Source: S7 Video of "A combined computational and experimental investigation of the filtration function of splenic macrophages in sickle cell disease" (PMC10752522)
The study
The authors combine microfluidic experiments and computer simulations to study how macrophages capture and hold red blood cells (RBCs) from patients with sickle cell disease, under different oxygen, flow and cell conditions.

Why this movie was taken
It is the experimental recording of a sickle RBC suspension passing macrophages under normoxia (gas mixture 20% O2, 5% CO2, balance N2); a simulation was built to match it. The macrophages are human THP-1 cells differentiated with PMA, about 16-22 µm in diameter in these experiments, sitting on the bottom of a microchannel. The RBCs are from HbSS patients, opsonized with IgG, at about 2% hematocrit; speed around the macrophages is about 150 µm/s, at 37°C. Single greyscale view on an inverted microscope; no fluorescent markers are described. No clock or scale bar is visible in the frames seen; frame interval and the flow direction in the experiment are not stated.

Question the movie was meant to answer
Do flowing sickle RBCs attach to the macrophages under normoxia, and if so how many, where, when, and do they stay attached?

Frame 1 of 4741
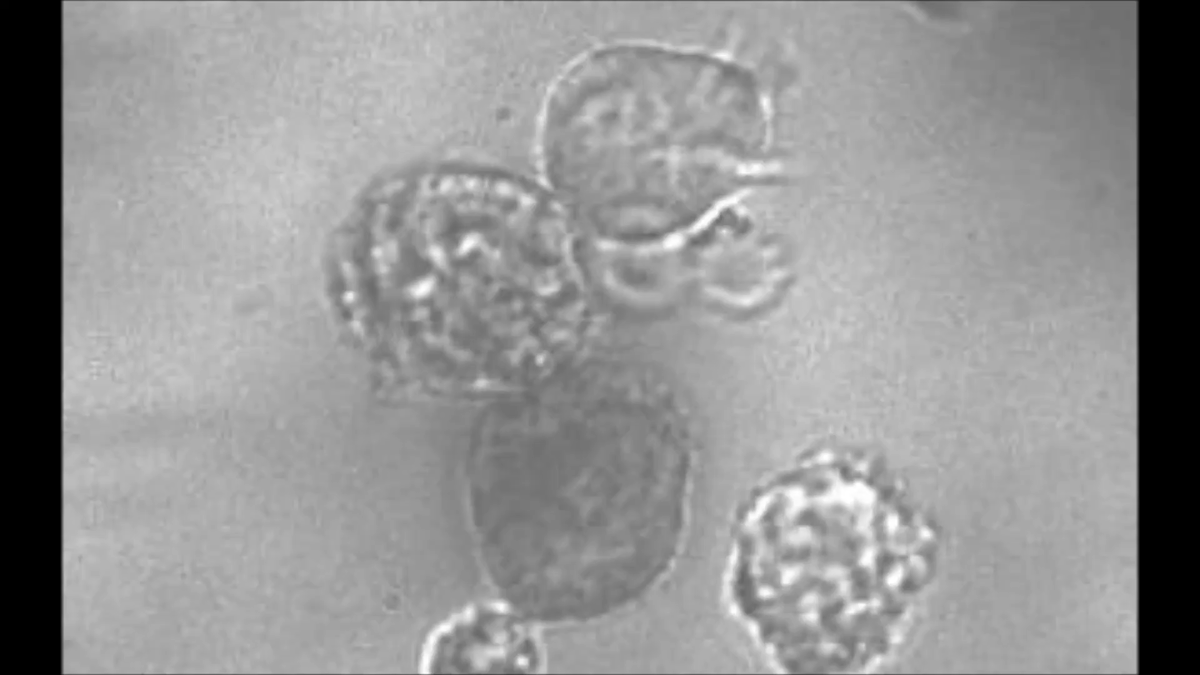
Splenic macrophages clear ageing or damaged red cells from blood, and this channel rebuilds that encounter with THP-1 macrophages on the floor and IgG-coated sickle RBCs carried past them. In macrophages generally, Fcγ receptors bind IgG on a red cell, and capture succeeds if enough bonds form during brief contact to resist the drag of flow; engulfment may follow. At 20% O2, HbS should be mostly oxygenated and unpolymerized, so many cells should stay discoid and deformable, though irreversibly sickled cells can keep their shape (PMC9963977). The test is whether adhesion still occurs under these conditions, and whether it lasts.

Three large macrophages now form a touching cluster, with a separate one beside it and a smaller rounded cell, partly out of view, below. Some are coarsely granular and others smoother with a sharp outline, which may reflect differences in spreading, focal height or health. Two ring-shaped bodies of RBC size, under half a macrophage's width, lie along the underside of the uppermost macrophage, the inner one in the crevice with its granular neighbour. They are probably RBCs, but one frame cannot tell cells held there from cells passing through. Faint streaks in the open fluid beside the lowest macrophage suggest that other RBCs are already moving fast through the field, so no retained cell is counted yet.

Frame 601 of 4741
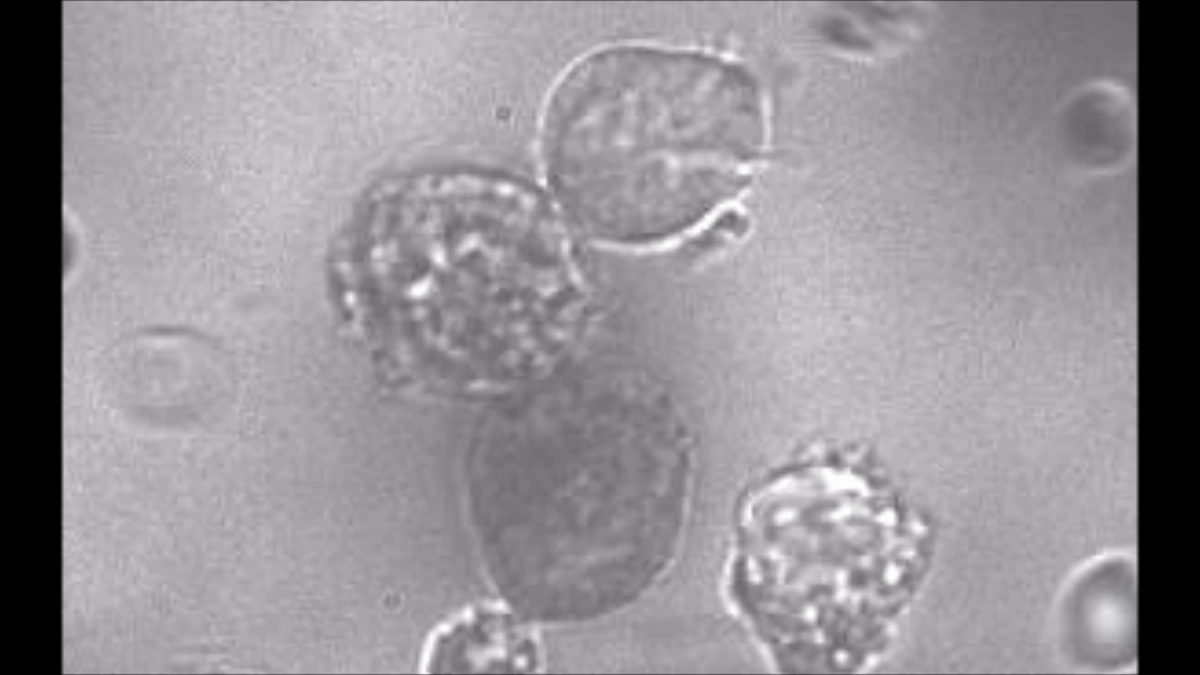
The macrophages have made no lasting capture so far, although the sickle RBC suspension is now reaching them. Flow carries RBCs in from the free side of the separate macrophage and away past the free side of the granular one, so the free flanks of the separate and uppermost macrophages face upstream. The two ring-shaped cells beneath the uppermost macrophage move into the crevice and are swept over the cluster within about 25 frames; they were passing, and if they touched, too few Fcγ receptor–IgG bonds formed to resist drag.

The lowest macrophage shows the clearest encounter. A smooth, round RBC drifts in just above the separate macrophage, turns edge-on beside the lowest macrophage's upstream edge for about 20 frames, then opens into a ring as it crosses over the top and leaves. Several RBCs are smooth and round to oval, which fits mostly oxygenated, deformable cells, though their shape also depends on tilt and focal height. Many others may travel above the macrophages and never make contact.

The small knob on the uppermost macrophage's underside persists, so it is probably part of the macrophage or stuck debris rather than a whole RBC. The macrophages themselves hold their positions, so they remain firmly anchored, and the count of retained RBCs is zero.

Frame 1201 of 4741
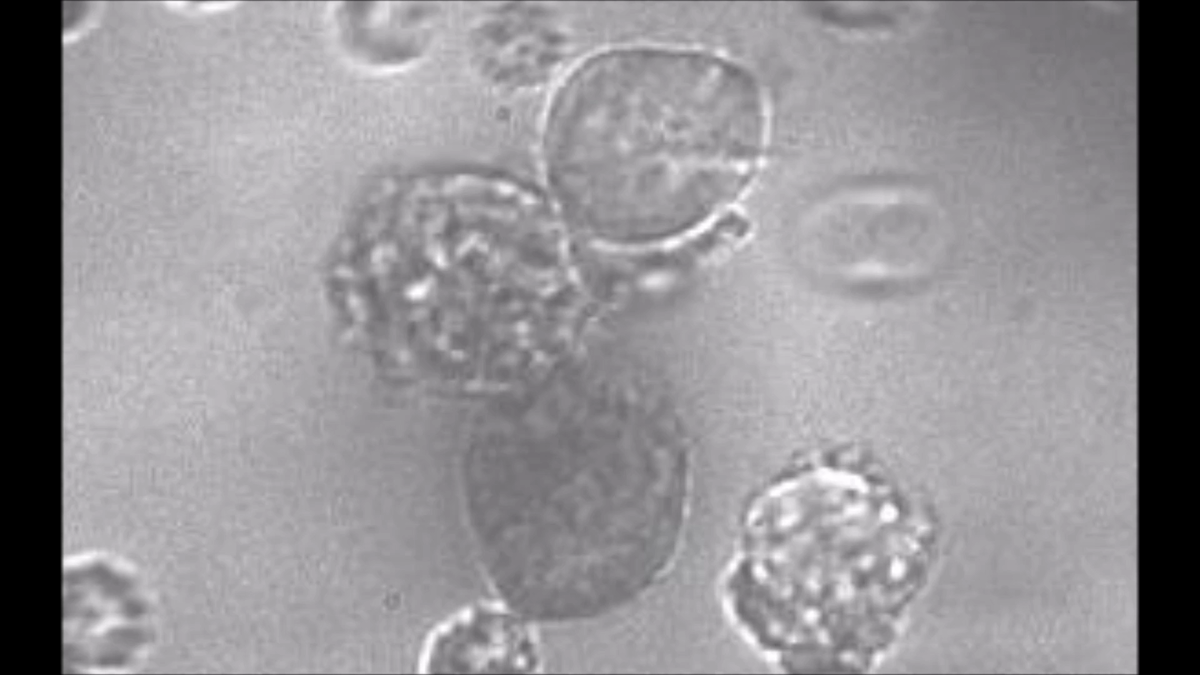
Sickle RBCs now reach the macrophage surfaces, but none stays. The lowest macrophage's upstream flank meets two RBCs in turn. The first crosses over it within about 25 frames. The second comes across the top of the separate macrophage, tumbles slowly at the lowest macrophage's edge for about 60 frames, then is swept across. On the separate macrophage, another RBC lies against the free lower flank and creeps beneath it over about 50 frames. A few Fcγ receptor–IgG bonds may add to these delays, but they do not outlast drag. Other RBCs overlying the cluster's junctions clear sooner, and some may simply have passed above it.

An elongated body now occupies the crevice between the uppermost macrophage and its granular neighbour, where RBCs lay at the start. Slower flow there probably lengthens contact, but this RBC has come in at a steady pace and could still be in transit. A dark lobe on the separate macrophage's flank facing the lowest macrophage has been present throughout the interval, so it is probably the macrophage's own ruffling and not a captured RBC.

Passing RBCs range from smooth ovals to textured, scalloped forms, so normoxia does not make them uniform. Confirmed retained RBCs remain zero, with the crevice a candidate.

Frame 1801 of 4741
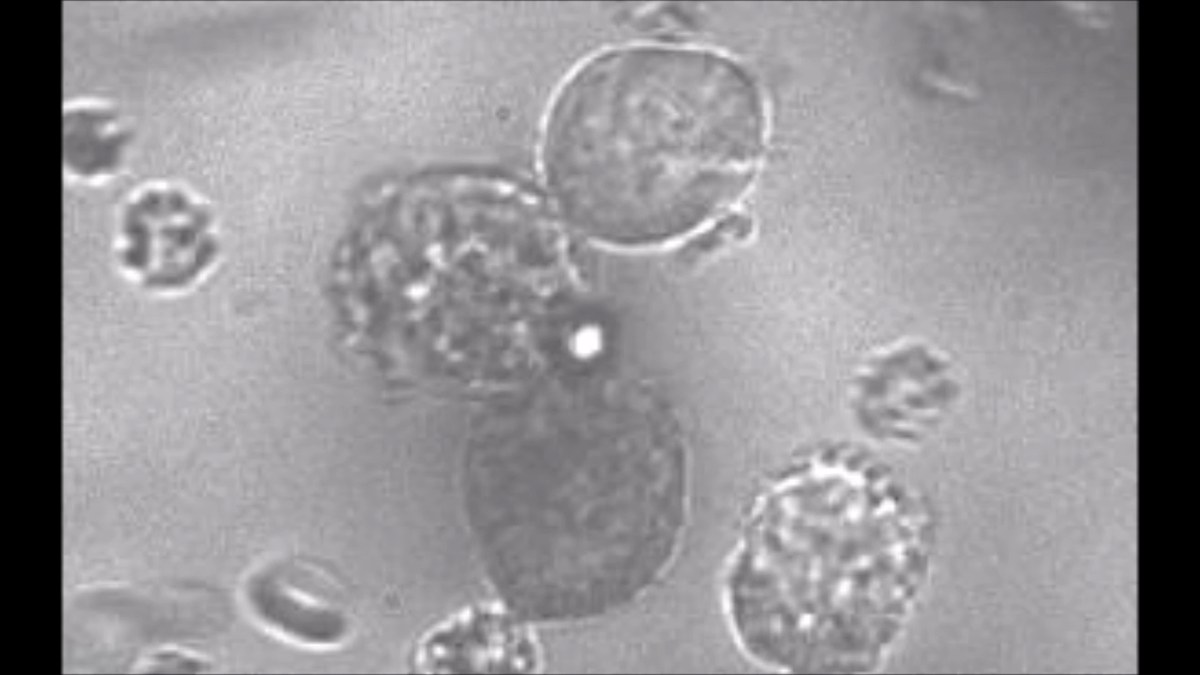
The macrophages still make only brief contacts with sickle RBCs. The crevice candidate clears promptly, and a spiky RBC that later stands edge-on there for about 25 frames is then carried over the cluster, so the notch delays cells without locking them in place. The uppermost macrophage gives the longest contact. An elongated RBC lies lengthwise along its free upper flank for about 70 frames, creeps around the outer edge and leaves downstream as a crescent. It is probably an irreversibly sickled cell, since 20% O2 should limit new HbS polymer; that shape did not secure it.

On the separate macrophage, an elongated RBC slides down the flank facing away from the cluster and passes beneath. A rounder RBC is a second arrival that does the same, and a scalloped cell follows later. Too few Fcγ receptor–IgG bonds probably form there to resist drag.

The separate macrophage's dark lobe has blended into a smoother outline, which supports its own ruffling. A small RBC, dark in the open fluid, brightens as it nears the cluster and now lies at the junction of the granular and lowest macrophages, probably lifted out of focus. Confirmed retained RBCs remain zero.

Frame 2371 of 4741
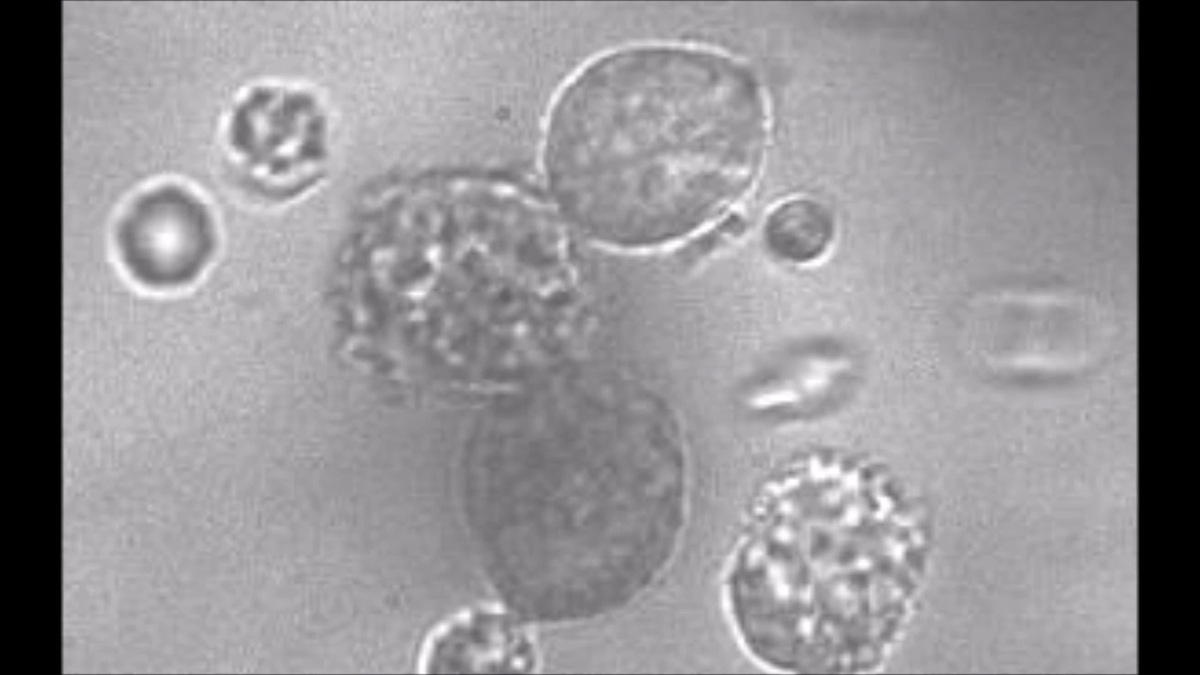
The macrophages still hold no RBC, despite repeated encounters. The bright-centred body at the junction of the granular and lowest macrophages crosses it promptly, so it was a passing cell. The lowest macrophage then delays a spiky RBC, which creeps along its upstream flank for about 65 frames before rising and crossing over the top. Meanwhile another RBC skims the top of the separate macrophage, tips against the lowest macrophage's edge and is carried across it too.

Later, a small, bright RBC waits at the upstream mouth of the cluster's junction for about 50 frames with a spiky RBC close behind, and both then cross. An elongated RBC seen there afterwards is a new arrival that also clears. RBCs brighten as they reach the cluster, probably because flow lifts them above focus, so overlap need not mean membrane contact.

A small, dark, round RBC now sits just off the uppermost macrophage's persistent knob, with a visible gap. It could be a dense or spherocytic cell, a fragment or a tilted RBC, and is a candidate only if it remains. IgG coating evidently does not guarantee capture: contacts may be too brief or too few for enough Fcγ receptor bonds to form. Confirmed retained RBCs remain zero.

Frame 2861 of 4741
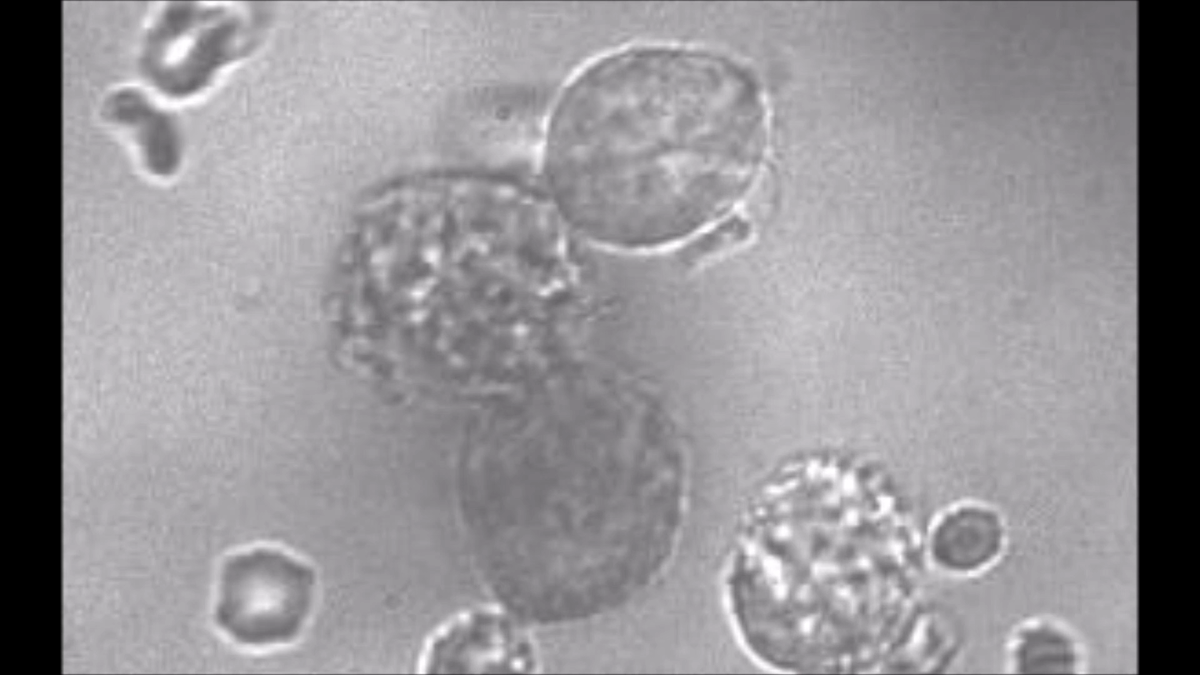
The macrophages still retain no RBC, but the separate one gives the clearest brief hold so far. A dark, round RBC settles against its flank facing away from the cluster and, for about 80 frames, shifts by only about a third of its own diameter. It then slides down the flank and disappears beneath the macrophage roughly 70 frames later. The same cell can be followed throughout. It probably crept or rolled on a few Fcγ receptor–IgG bonds that then failed, although flow pressing it against an upstream surface could stall it without them. The flank now has two new candidates: a small, dark RBC just off the edge, and a textured body against its lower side.

The candidate beside the uppermost macrophage's knob comes to touch or nearly touch it, then brightens and crosses the junction with the granular macrophage into open fluid. Two different bright RBCs, one ring-shaped and one spiky, cross the cluster's lower junction in succession, probably above focus. Bent, two-lobed RBCs travel freely, so abnormal shape at 20% O2 does not by itself secure capture.

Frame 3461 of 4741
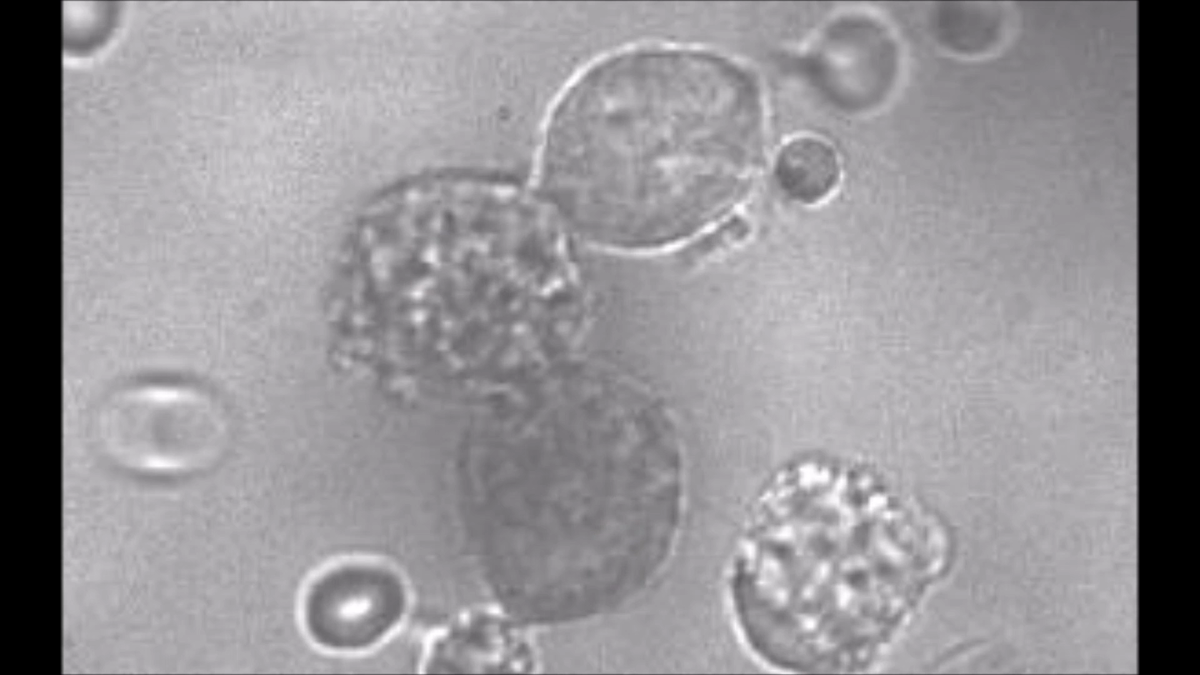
The macrophages still retain no RBC, but the two upstream flanks now show much longer encounters. On the separate macrophage, the small RBC noted just off the edge comes into contact and stays for about 185 frames, creeping by roughly one cell diameter toward the macrophage's upper side. It then brightens, swings around the upper edge and is carried across the lowest macrophage into open fluid. Any Fcγ receptor–IgG bonds let it creep and failed once it met faster flow; the textured body lower down left early.

The uppermost macrophage detains an RBC lying lengthwise along its flank for about 160 frames. A second RBC runs into it and passes over both, while the first stays, folds over the edge and at last slides around the outer shoulder and away. Flow probably pressed it against the macrophage and carried it over. These flanks face upstream, where the flow itself prolongs contact without locking cells in place.

A dark, round RBC from the open fluid now touches or nearly touches that flank, making it a new candidate. The separate macrophage grows a bulge on its upstream side over the last 100 frames or so, with no cell arriving there, so it is the macrophage's own protrusion.

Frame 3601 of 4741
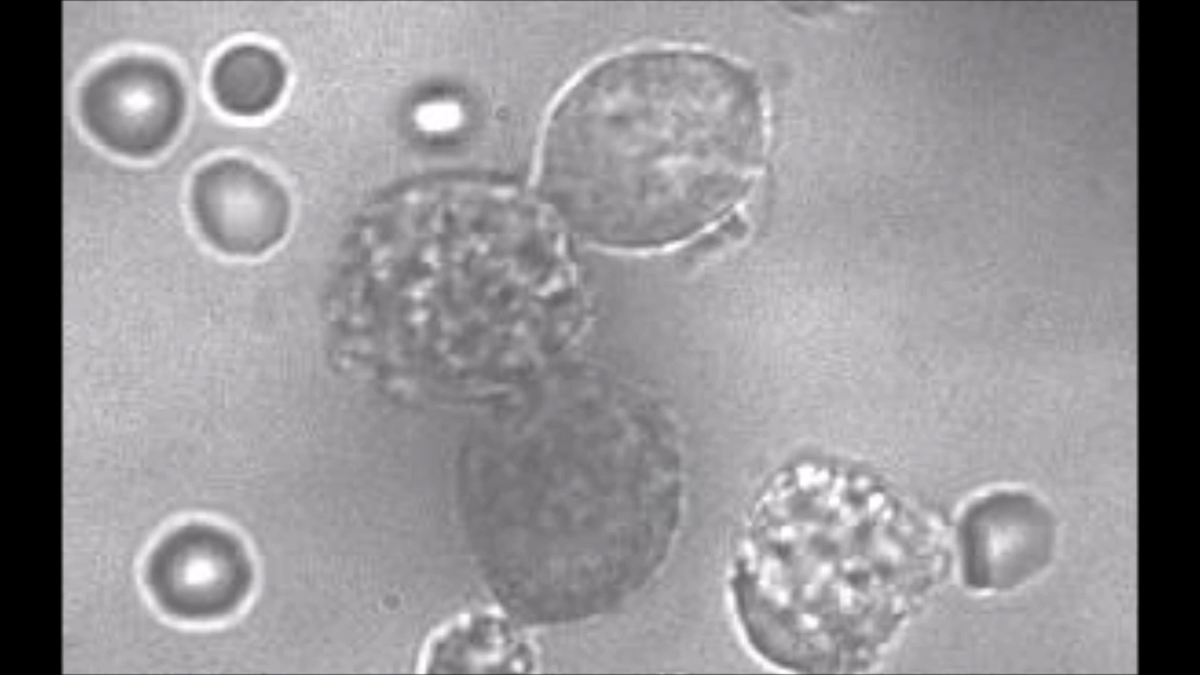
The uppermost macrophage holds up an RBC without capturing it. The small, round RBC sits almost still against the free flank through the first half of the interval, then brightens as it rises out of focus, slides over the macrophage and speeds up into the open fluid beyond. This sequence supports the earlier guess that these flanks face upstream. Flow pressing the cell into a stagnation zone could explain the stall alone; a few Fcγ receptor–IgG bonds may have added to it, then failed as the cell climbed into faster flow.

RBCs near the floor drift slowly downstream while others streak past, probably higher up, so contact time likely depends strongly on height.

The separate macrophage's bulge persists and now tapers toward a newly arrived RBC, favouring its own protrusion over an overlapping cell. That RBC appears to touch the tip, and its facing side looks straight, either flattened or folded. It is a new candidate; confirmed retained RBCs remain zero.

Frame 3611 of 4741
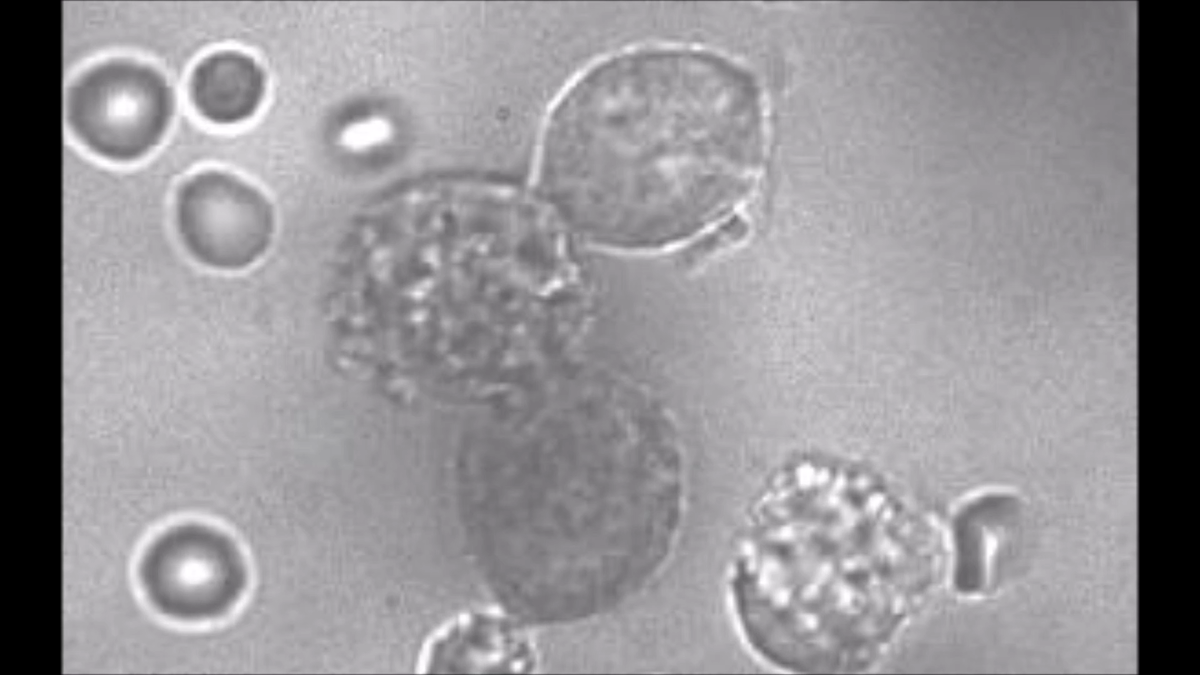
The separate macrophage is holding up the RBC at the tip of its bulge. The RBC's near side stays against the tip while free neighbours are carried downstream, and its far side draws in, so a broad, flat-sided cell becomes a narrow, bent one. It is probably folding or turning edge-on as flow presses it against the upstream-facing tip. If it is folding, its membrane is still pliable, as expected for mostly unpolymerized HbS at 20% O2.

Fcγ receptor–IgG bonds may be anchoring the near side, but flow pushing the cell onto an obstacle could stall it without them. Resisting drag once it swings around the macrophage would be the better test of adhesion.

The small RBC that the uppermost macrophage has just let go, now bright and out of focus, tumbles past the granular macrophage's edge several times faster than the in-focus cells. Nearly still on the flank and fast once lifted, it shows in one cell how strongly height sets speed. The RBC downstream of the lowest macrophage drifts slowest, perhaps sheltered in its wake. Confirmed retained RBCs remain zero, with the tip cell a stronger candidate.

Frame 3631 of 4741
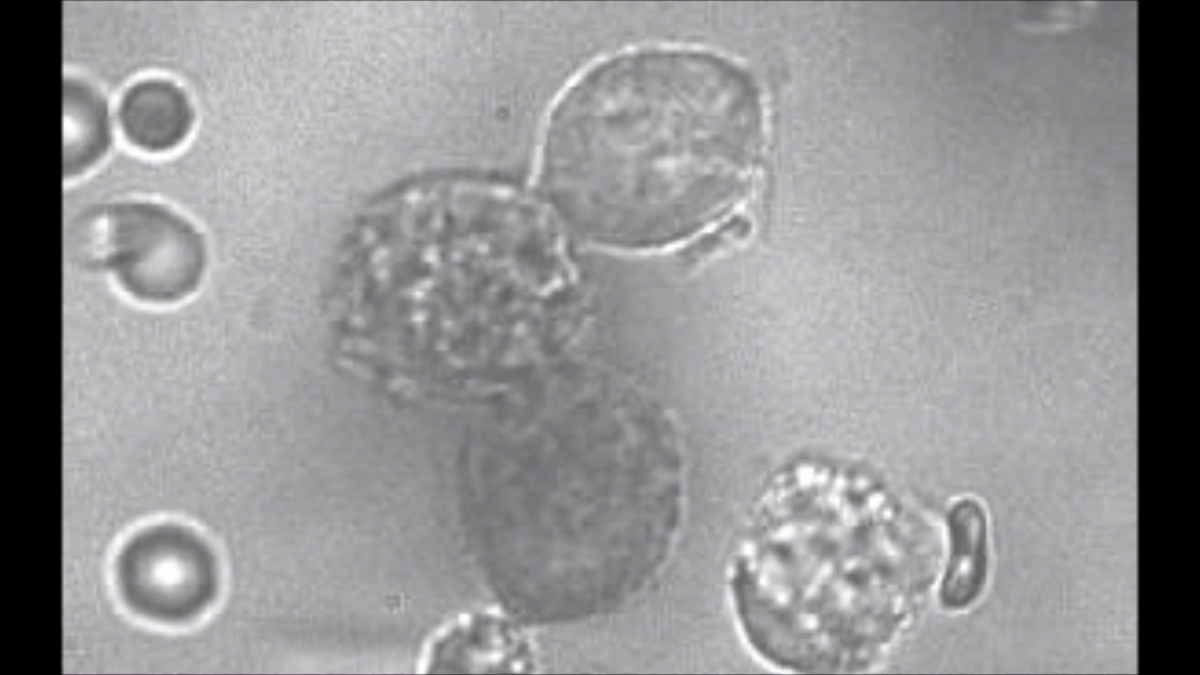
The separate macrophage keeps hold of the RBC at its upstream tip, and the cell has settled quickly into a stable pose. Its far side swings in early, then it stays a narrow, dumbbell-like body against the tip while free neighbours drift on by up to about one RBC diameter. That profile resembles a biconcave disc seen edge-on, so I now favour turning over the folding suggested before, and the shape change says less about membrane pliability. Lying broadside to the flow presses one face onto the tip, which could increase contact for Fcγ receptor–IgG bonds, but the same pressure could hold it without them.

Free cells step forward together at regular intervals, which is uneven frame timing and not a change in flow, so stalling is best judged against neighbours. The small bright RBC shed by the uppermost macrophage overtakes and crosses over an in-focus RBC whose rounded outline persists, supporting travel at different heights. Lasting retention remains unconfirmed.

